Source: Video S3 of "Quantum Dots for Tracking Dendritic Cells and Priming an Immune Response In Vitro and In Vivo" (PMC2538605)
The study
The authors use quantum dots (QDs, bright photostable fluorescent nanocrystals) to image mouse dendritic cells in culture and in lymph nodes, and test them as carriers of antigen to T cells.

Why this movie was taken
It is part of the basic description of QD-containing compartments inside living dendritic cells. Cells were grown from mouse bone marrow with GM-CSF and given medium containing 2 nM QDs, normally at 37°C; no drug treatment is mentioned for this movie. Red is QD fluorescence, the only marker shown; the paper calls the QD-containing spots inside the cells vesicles. Nothing marks the plasma membrane, nucleus or other organelles. It is a single-panel, close-up time-lapse from a video-rate two-photon microscope, each image an average of 15 video frames. The printed clock runs from 00:00 to 04:00, most likely min:s. The time since QDs were added is not stated. No scale bar is visible in the frames supplied; the paper gives vesicle sizes up to about 1 µm.

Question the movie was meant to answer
How do individual QD-containing vesicles behave over time inside a dendritic cell, in position, size, brightness and relation to their neighbours?

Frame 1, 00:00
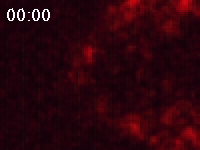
A dendritic cell samples its surroundings by endocytosis, and here it has taken up quantum dots from the medium and packed them into vesicles. In immature GM-CSF-grown dendritic cells generally, macropinocytosis and receptor-mediated uptake feed early endosomes, which motors carry along microtubules and which fuse, divide and mature into late endosomes and lysosomes, where antigen is processed for display to T cells. Because the dots are photostable and resist digestion, they should keep reporting where their compartment goes; the movie asks whether single vesicles travel, merge, split or change their load over four minutes.

At the start, the cell already holds cargo in several separate compartments of unequal brightness, so uptake came before filming. The brightest vesicles lie in two groups on either side of a dim central region, with one compact, slightly elongated vesicle on the border between this region and the nearly empty area beyond, which is probably outside the cell. The dim centre could be the nucleus, which would exclude vesicles, or cytoplasm with little cargo in this focal plane; nothing marks either. Some larger patches may be clusters of vesicles too close to resolve, and a dim one may hold few dots or sit out of focus. One frame cannot reveal movement.

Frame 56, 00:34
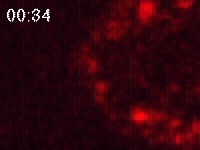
The dendritic cell carries one quantum-dot vesicle along the thin band of cytoplasm at its edge and gathers two others in line with it. The border vesicle barely moves until 00:14, then slides along the edge by roughly three of its own diameters in about seven seconds, stopping near 00:21. It stays visible throughout, so this is one travelling vesicle rather than one fading while another appears. A second vesicle lies farther along the edge from 00:19, and a third resolves behind the traveller by 00:28, giving the row of three that the authors mark with arrows at 00:33. The two farther ones close on each other, their spacing falling by more than half between 00:22 and 00:34, yet two peaks remain, so this is approach rather than fusion. So fast and directed a run suits a motor on a microtubule, though nothing here marks either.

Cargo in both flanking groups becomes brighter and more compact, but not together: one group gathers gradually by 00:22, consistent with clustering, whereas the other jumps within a second at 00:25, as the edge vesicle briefly dims. A focus shift explains that jump better than fresh uptake. The centre stays nearly free of cargo, consistent with a nucleus, though unproven.

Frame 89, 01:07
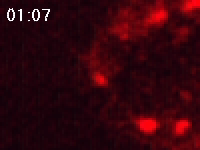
The dendritic cell pools its three edge vesicles into one compartment. They form a tight chain by 00:39 and still show as three beads at 00:41; then the chain shortens from both ends, with the lowest vesicle drawn up into it, and by 00:45 one compact spot remains near the former upper pair. Its peak brightness rises by about 70 per cent while the chain's total signal stays nearly the same. That fits all three loads gathering into a smaller space, and makes it less likely that the lowest vesicle simply left focus. The spot stays single through 01:07, which fits homotypic endosome fusion, where contents mix, better than a passing contact. Tight docking below the resolution limit remains possible, because no membrane marker can decide.

The bright vesicle in the lower group shows a similar sequence: a side extension at 00:34 becomes a second lobe by 00:44, then a rounded body by 00:55. Its neighbour, two-lobed at 01:00, is compact and brighter at 01:07, too recently to call fusion. In other cells, Rab5 or Rab7 tethers and SNAREs drive such mergers, probably here too.

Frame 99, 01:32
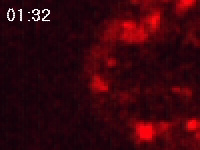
The dendritic cell holds its quantum-dot vesicles nearly in place until 01:14; the recording then skips to 01:31, by which time they are rearranged, so the moves in between were not seen. The merged edge vesicle stays a single spot through 01:14, which strengthens the case for fusion. By 01:32 it is dimmer and stretched along the edge, perhaps tubulating, starting to divide or tilting through focus. The small, faint vesicle on its inner side was already separate by 01:13, close to where it lies at 01:32, so it did not arise from that stretching; it is simply easier to see.

After the gap the two heavily loaded lower vesicles lie about a quarter farther apart, with fainter cargo between them. That opposes simple pooling and suggests separate movement, although identities across the gap are inferred and one vesicle is now partly out of view. Shape alone is weaker evidence of fusion there than I implied: the right-hand vesicle lengthens again at 01:09–01:10 and rounds up by 01:12.

In the upper group, diffuse cargo is brighter and more clumped after the gap, probably through clustering or movement into focus. The cargo-poor centre persists, still consistent with a nucleus.

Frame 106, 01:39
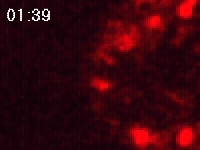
The dendritic cell keeps its merged edge vesicle intact, which weakens my suggestion that it was dividing at 01:32. The vesicle rounds up by 01:36, dims briefly, then regains brightness as a single body by 01:39, now pointing inward. Reorientation or tilting through focus explains this better than loss of cargo. The small inner vesicle remains separate and lies at the end of a faint streak joining the upper edge cargo, perhaps a tubule or unresolved vesicles.

Heavier compartments are moving by different amounts, so drift of the whole cell cannot explain everything. The right lower vesicle shifts away from the centre mainly by 01:36, looking larger at least partly because it comes fully into view, while its partner creeps the same way by about a third as much. The upper cluster condenses toward the edge vesicle, and its neighbour stretches repeatedly before rounding up. Motor pulling probably contributes, with cell shape change and focus as alternatives.

Two faint central vesicles fade by 01:36, and a thin streak appears nearby by 01:39, too faint to link to them. I see no new fusion.

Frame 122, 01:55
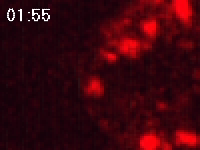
The dendritic cell is gathering its upper quantum-dot cargo more tightly, but its vesicles still meet without clearly merging. The upper cluster spreads at 01:42, stretches into a streak along the edge at 01:44, then regroups and becomes compact and brighter by 01:55. Such repeated reshaping fits several unresolved vesicles or tubules better than one rigid body. The small inner vesicle stands out as a rounded spot by 01:47. The gap narrows mainly because the cluster shifts toward it, yet both remain distinct. Late in the interval, the neighbouring bright vesicle also shifts toward the cluster.

The merged edge vesicle contracts at 01:47, then broadens and edges outward as one body, again arguing against division. The lower pair partly reverses its earlier separation: one vesicle moves toward its partner, which mostly reorients in place. These unequal movements suggest local motor pulling or cytoplasmic flow, with focus affecting apparent size. The thin central streak gives way to a faint spot that lasts to 01:55, perhaps a vesicle caught while moving.

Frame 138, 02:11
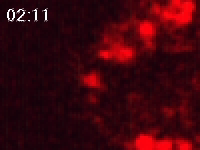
The dendritic cell brings the small inner vesicle into contact with its upper cluster, but the two do not clearly fuse. The vesicle dims as the gap closes by 02:00, the pair forms a nearly continuous bar at 02:06, and two linked peaks are visible again at 02:11. Docking, perhaps with tethers holding the membranes, fits better than complete mixing; a brief, partial fusion cannot be excluded.

Faint cargo lies between this cluster and the edge vesicle from 01:58 to 02:03, then disappears, perhaps a small carrier or tubule passing through focus. The edge vesicle dims and recovers, again as one body, and creeps toward the cluster.

In the lower group, the right-hand vesicle moves toward its partner, lengthens at 02:09 and resolves into two bodies by 02:10. That looks more like division, or an unresolved pair parting, than a newcomer entering focus. The farthest upper compartment becomes ring-like at 02:10–02:11. A small vesicle that had stood beside it at 02:05–02:08 moves against it and closes part of the outline, so this is more likely clustered vesicles than one large vesicle with cargo near its membrane.

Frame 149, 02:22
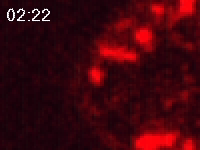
The dendritic cell draws its upper compartments closer together, while the ring-like compartment comes apart. The ring opens at 02:13 and becomes a solid body by 02:15. As that body shifts away, the small vesicle that had closed its outline stands apart again through 02:22, which supports a cluster of vesicles, although tilt or focus could also change the outline.

The docked pair keeps two peaks joined by dimmer cargo at 02:15–02:16, then narrows into a nearly even rod by 02:22. Aligned vesicles or a tubule could produce this, and one even frame does not prove mixing. The neighbouring bright vesicle approaches the pair by 02:15, backs off by 02:17 and returns by 02:21, whereas the edge vesicle approaches only after 02:18, so separate local pulls are likely.

In the lower group, two of the three bodies join only at 02:21–02:22, too recently to call fusion. A faint curved rim, clearest at 02:18, links the edge vesicle's region to this group. It probably marks the cell border, perhaps from surface-bound dots or small peripheral vesicles.

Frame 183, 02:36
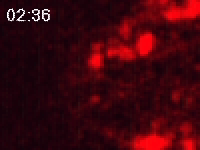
The dendritic cell breaks up its upper rod of cargo, and part of it may pass into the neighbouring bright vesicle. A small spot separates at the rod's inner end by 02:28. At 02:30–02:31 the bright vesicle joins it through a short, curved tail, yet the spot stands alone again at 02:32–02:34. It lies against the bright vesicle at 02:35, and by 02:36 one oblong body, clearly larger than the bright vesicle was, replaces both, while the rod is shorter and dimmer. That order fits fusion after reversible docking, but overlap or a focus shift could look the same. The reappearing spot indicates that the even rod at 02:22 was not fully mixed.

The edge vesicle, which the authors mark along with the rod at 02:30, approaches it in steps. Dim cargo bridges the two at 02:25–02:26, the edge vesicle slips back and the bridge fades by 02:29, then it advances again. It extends a faint process that becomes a small lobe by 02:36, yet a narrow gap remains, so they have not fused.

The joined lower body stays single and grows more compact, making fusion likelier. A faint spot persists along the cell's rim, favouring a peripheral vesicle over surface-bound dots there.

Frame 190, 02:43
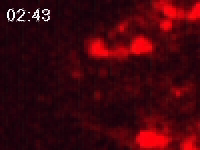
The dendritic cell now links its edge vesicle to the upper rod, so three compartments form one chain. The edge vesicle's small lobe reaches the rod by a thin bridge at 02:37–02:38, closing the gap, and the link persists through 02:43. From 02:40 the edge vesicle becomes larger and brighter and takes in the lobe's position, while the rod stays a dim bridge. Cargo flowing through a tubule or partial fusion would produce this, but tight docking or movement into focus remains possible. Full mixing has not occurred, since two loaded ends remain.

The bright vesicle stretches toward the rod by 02:40, rounds up, then ends broader beside it, so its contact looks dynamic, perhaps repeated tugging by motors.

In the farthest upper cluster, a rounded vesicle emerges by 02:40 and stands out by 02:42, on the side facing the bright vesicle. It may be budding or simply becoming resolved from clustered neighbours. The lower body stays single, further supporting fusion there.

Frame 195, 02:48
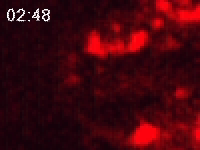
The dendritic cell keeps its three upper compartments tethered in a chain without merging them. The bright vesicle rounds up and pulls slightly clear of the rod at 02:44, then lengthens obliquely until its lower end touches the rod again by 02:48. The edge vesicle stays joined to the rod but stretches upright, so the chain bends into a U. The rod regains its own peak by 02:45, which weakens my suggestion that its cargo was draining into the edge vesicle; docking with flexible links, or brief partial fusion, fits better.

The rounded vesicle beside the farthest upper cluster now stands clear of it and moves toward the bright vesicle, mainly by 02:46. It is therefore a separate carrier, though I cannot tell whether it budded there.

The chain, the small vesicle above it and the joined lower body all shift outward, perhaps through cell shape change, while the other lower vesicle moves inward. Whole-cell drift cannot explain both, so local motor pulling or cytoplasmic flow probably contributes.

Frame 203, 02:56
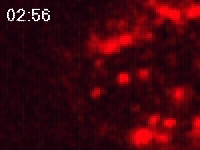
The dendritic cell delivers the separate small carrier to the bright vesicle, then a different layer of its cytoplasm comes into view. The carrier touches the vesicle's outer end by 02:51, and by 02:53 the two form one forked, upright body that lasts to 02:55. That fits docking or early fusion. The edge vesicle flattens toward the rod by 02:51 and moves inward by 02:55, when the bridge between the chain's loaded ends brightens, so the compartments are linked more tightly but not evenly mixed.

Between 02:55 and 02:56, several rounded vesicles appear at once in the cargo-poor centre, small ones appear around the lower body, and the chain and cell rim dim. Motors could hardly coordinate this within about a second; a focus jump is far likelier. The centre therefore lacks cargo only in the earlier plane, with vesicles probably lying above or below a nucleus. I cannot judge the carrier's fate, or call the dimmer chain cargo loss, across this jump.

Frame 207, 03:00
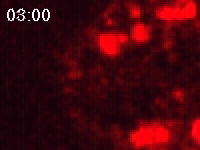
The dendritic cell swaps contacts within its upper chain: the middle compartment, the former rod, lets go of the bright vesicle and moves against the edge vesicle. The rod is continuous with the bright vesicle at 02:57, only a thin bridge to it by 02:58, a compact spot between both neighbours at 02:59, and a shoulder on the edge vesicle by 03:00, with a dark gap behind it. A switch within about three seconds fits reversible tethering and opposing motor pulls, perhaps with brief, partial fusion. The edge vesicle turns upright and enlarges, but the shoulder remains, so mixing is unproven.

The central vesicles vanish and the chain and faint rim return by 02:57, supporting a brief focus jump. A small spot again stands above the bright vesicle from 02:58, joined by a dim neck. If this is the delivered carrier, it docked without fully merging, which weakens my early-fusion reading.

The lower body returns as one broad, lobed mass, perhaps with unresolved neighbours, while the farthest upper cluster gathers into a continuous bar.

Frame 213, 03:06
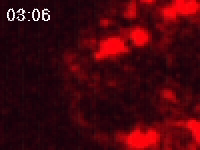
The dendritic cell appears to take the former rod into its edge vesicle. The rod's shoulder blends into a smoother outline by 03:02–03:03, and a single oblong body remains by 03:05. That fits fusion after docking, but overlap or tight contact is possible and saturated signal could hide two peaks. This body leans inward to touch the bright vesicle at 03:04, then a narrow gap returns by 03:05–03:06, so that contact is again reversible.

From 03:03 the opposite end draws out a tapered tail toward the cell rim, distinct through 03:06. A motor pulling a membrane tubule would deform the vesicle this way; a small attached neighbour could look the same. Nothing has pinched off.

The lower body shifts toward the rim and shows a notch between two lobes from 03:04, which weakens my earlier case for complete fusion there. Its neighbour enters further and extends a thin arm toward it. The spot above the bright vesicle stays unmerged.

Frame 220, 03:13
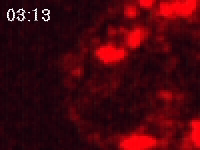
The dendritic cell draws the merged edge vesicle's outer tail back in and reshapes the vesicle toward its bright neighbour. The tail shortens by 03:07 and is gone by 03:08 without pinching off, as expected of a membrane tubule whose pull is released. By 03:10 a thinner arm extends inward instead, nearly reaching the bright vesicle at 03:10–03:11, then shortens by 03:13 into a small lobe set off by a shallow notch. This lobe lies on the side where the rod joined, so complete fusion now looks less certain; a soft, fused compartment pulled from its other side would look similar.

The bright vesicle narrows and tilts toward the arm, and both shift inward with the small vesicle outside them, so cytoplasmic flow or cell shape change may add to motor pulling. The carrier above the bright vesicle becomes rounder and clearly separate, further evidence against their fusion.

The lower body loses its notch by 03:10 while its neighbour's arm retracts, but fusion there remains unresolved because the body is partly out of view.

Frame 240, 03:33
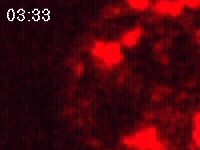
The dendritic cell keeps bringing its edge and bright vesicles into brief contact, but the edge vesicle's growth afterwards is too large to have come from its partner alone. Its inward arm reaches the bright vesicle at 03:15–03:16 and is withdrawn by 03:17, leaving one compact body, which again favours fusion with the former rod. The bright vesicle then forks at 03:23 and stretches to join the edge vesicle at 03:25–03:27. By 03:28–03:33 they are nearly separate; the edge vesicle's bright area is about half as large again as before contact, whereas its partner has lost only about a sixth. Saturated signal hides true load, so some "kiss-and-run" transfer remains possible, but cargo rising from another plane, an unresolved vesicle joining or reshaping is likelier. A faint stalk on its side toward the cell centre, seen from 03:21 as the vesicle lengthens there, fits such an addition.

The small carrier pairs with a vesicle of the farthest upper cluster by 03:20, forming one elongated body that joins the cluster by 03:23 and partly separates by 03:33. It has probably changed partners, again without proven fusion.

The lower body gains a lobe from 03:23, notched at 03:26, then broadens, perhaps as another vesicle docks. A small vesicle keeps its place on the cell border throughout, supporting peripheral vesicles there.

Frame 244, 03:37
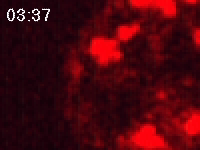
The dendritic cell re-tethers its edge vesicle to the bright vesicle, still without pooling them. A bridge spans the gap at 03:34, brightens into a continuous join at 03:35, then thins by 03:37 while both bodies keep their own peaks. The edge vesicle stays large and its partner is no smaller afterwards, so this contact gives no sign of cargo transfer. Both edge closer to the rim together, as linked vesicles would if pulled or carried by cytoplasmic flow.

The edge vesicle also pushes out a small lobe toward the cell centre, barely visible at 03:34, knob-like at 03:36 and partly drawn back by 03:37. That fits a brief membrane pull by a motor, or a small docked vesicle; nothing has pinched off.

The farthest upper compartments join into one bar by 03:36, probably clustering. The lower body loses brightness at its outer tip while its neighbour moves inward, again unequal movement. The faint curved rim, clearest at 03:36, still fits the cell border.

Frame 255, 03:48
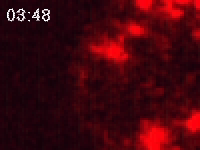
The dendritic cell keeps its edge and bright vesicles tethered without pooling them. The edge vesicle draws in its inner lobe by 03:39–03:41 as it stretches toward its partner; their bridge thins by 03:42, then thickens again at 03:46, with both bodies still distinct. Repeated tugging on a docked contact or membrane tubule fits best. The edge vesicle's bright area shrinks by about a fifth from 03:40 to 03:45 while its partner stays the same size, so reshaping or focus explains much of its apparent size, not cargo handed across.

Along the cell border, the small vesicle seen there earlier brightens and creeps slightly away from the edge vesicle. A second lies beyond it by 03:41, and by 03:46 they form one elongated streak, docked or unresolved. This further supports peripheral vesicles rather than surface-bound dots there. The farthest upper bar separates by 03:41, so its joining was clustering rather than fusion.

Between 03:46 and 03:48, the edge vesicle, its partner and the border vesicles dim together, and the bridge breaks into a stub. A focus shift or tilt explains this better than simultaneous cargo loss, so I cannot call it true separation. The lower body stays bright and becomes rounder, so the shift affects depths unequally.

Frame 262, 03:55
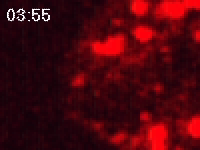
The dendritic cell now releases the tether between its edge and bright vesicles, and each keeps a heavy load. Brightness recovers by 03:49 with a dim bridge still present at 03:50, so the loss at 03:48 was mainly focus. By 03:52 a dark gap separates them and lasts to 03:55 while both stay bright, which makes this separation more convincing and favours reversible docking over lasting fusion.

The edge vesicle carries an outer lobe whose notch fills by 03:55, giving one elongated body: a small partner merging, or a retracted membrane extension. Its inner lobe fades from 03:52, leaving faint cargo nearby, perhaps a thin tubule or a carrier leaving focus; pinching off is unproven.

Along the border, a vesicle is compact at 03:50, a curved streak at 03:52 and compact again by 03:53, probably moving or stretching along the cortex. Several small vesicles line the rim toward the lower body, which narrows by 03:55 as its outer shoulder dims, so that mass probably included unresolved neighbours.

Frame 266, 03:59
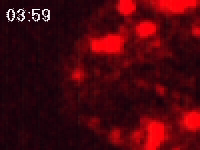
The dendritic cell ends the movie with its edge and bright vesicles apart and both still heavily loaded, so the gap that opened at 03:52 outlasts their earlier brief separations and favours reversible docking. Most compartments shift the same way by a small amount, which is probably cell movement or drift. Against that background, the nearest upper vesicle moves toward the cell rim, mainly after 03:57, leaving a wider gap from its cluster, so it probably has its own motor pull.

A faint carrier above the edge vesicle approaches its inner shoulder by 03:57 and becomes a dim projection there by 03:58, perhaps docking. The border vesicle stretches and dims at 03:57, then is compact again by 03:58, more like reversible deformation or tilt than division. A small vesicle beside the lower body fades by 03:57, through contact or focus.

Over four minutes, these vesicles mostly tug, dock and release. The early edge merger remains the best fusion candidate, but without a membrane marker it is unproven.

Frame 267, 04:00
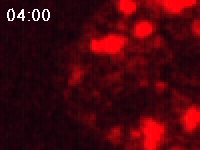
The dendritic cell keeps its edge and bright vesicles separate in this last second, though they lean together again: the edge vesicle's inner shoulder extends slightly while its partner shifts toward it, narrowing the gap without a bridge. The movie therefore ends with the partners still able to re-dock, so their release need not be permanent.

The border vesicle stretches obliquely and dims, much as it did at 03:57 before recovering, which again suggests reversible deformation or tilt. Beside the lower body, a small spot is clearer than at 03:59; if it is the vesicle that faded by 03:57, that vesicle had left focus or been hidden rather than merged. The lower body broadens on its inner side and its neighbour lengthens, but changes this small over one second could be focus or membrane jitter. I see no new fusion or division.

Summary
Dendritic cells take up material from their surroundings and sort it through endosomes, which motors move along microtubules and which exchange contents through tethering and SNARE-driven fusion. This cell already holds quantum-dot cargo in several vesicles at 00:00, around a cargo-poor centre that may be the nucleus. One vesicle runs along the cell edge at 00:14–00:21; three line up there by 00:33 and condense at 00:41–00:45 into one brighter spot with about the same total signal, probably through fusion. Upper compartments then gather (01:55), dock, and form a three-part chain (02:37–02:48). The middle compartment switches from the bright vesicle to the edge vesicle at 02:58–03:00 and appears to merge with it by 03:05. The edge vesicle extends and retracts processes, then repeatedly meets and leaves its bright neighbour (03:15–03:52). The two end apart and heavily loaded at 04:00. Neighbouring vesicles often move unequally, so local pulling probably acts alongside cell movement and focus changes. Microtubules are a good candidate: in the same study's nocodazole movie the vesicle pattern persists much better over about 20 seconds after the drug than before, whereas cytochalasin D makes little difference. Each is one field, however, and the nocodazole view also blurs.

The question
The movie answers partly. It clearly shows that vesicles change position, outline and neighbours within seconds: compare 00:14 with 00:21, and the partner switch at 02:58–03:00. Contact is often reversible, as at 02:25–02:29 and 03:34–03:52. Fusion is likely but unproven at 00:41–00:45, 02:35–02:36 and 03:00–03:05, because tight docking can look the same. Division is not established: some bodies separate, as at 02:09–02:10, but may have been unresolved neighbours. Signal within the cell's part of the view rises nearly threefold over the movie while the area outside stays flat, so this is not simply a brighter display. More loaded vesicles entering the focal plane or view, fresh uptake and denser packing remain possible, and saturation hides true load late on. The recording skips 01:15–01:30, so identities across that gap are inferred, and focus jumps briefly at 02:56 and 03:48.

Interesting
1. The edge vesicle grows by about half after meeting its neighbour (03:25–03:33), but the neighbour loses far too little to supply this, and part of the growth fades by 03:45. Cargo from another depth, or reshaping, is likelier than kiss-and-run transfer, which does occur between late endosomes and lysosomes in other cells (PMC8186482). Confidence is moderate. Test: load vesicles with two QD colours, label membranes and image unsaturated volumes.

2. Vesicles extend short processes that retract without visible pinching, such as the tail at 03:03–03:08 and the arm at 03:10–03:17. I am fairly confident of the shape changes, less so of the cause. In mouse dendritic cells, early-endosome tubules still form without intact microtubules but fail to detach (PMC7156633), so microtubule motors may matter more for cutting than for extending them. Test: label membrane and microtubules, and compare how often processes form and detach with nocodazole or without kinesin-1.

3. A small vesicle keeps its place along the cell border from about 03:06 to the end, sometimes with a companion, while heavier ones lie deeper. These could be early endosomes awaiting delivery or a recycling pool. Confidence is moderate that they are peripheral, low on identity. Test: label plasma membrane, Rab5, Rab11 and LAMP1, and pulse-chase the QDs.

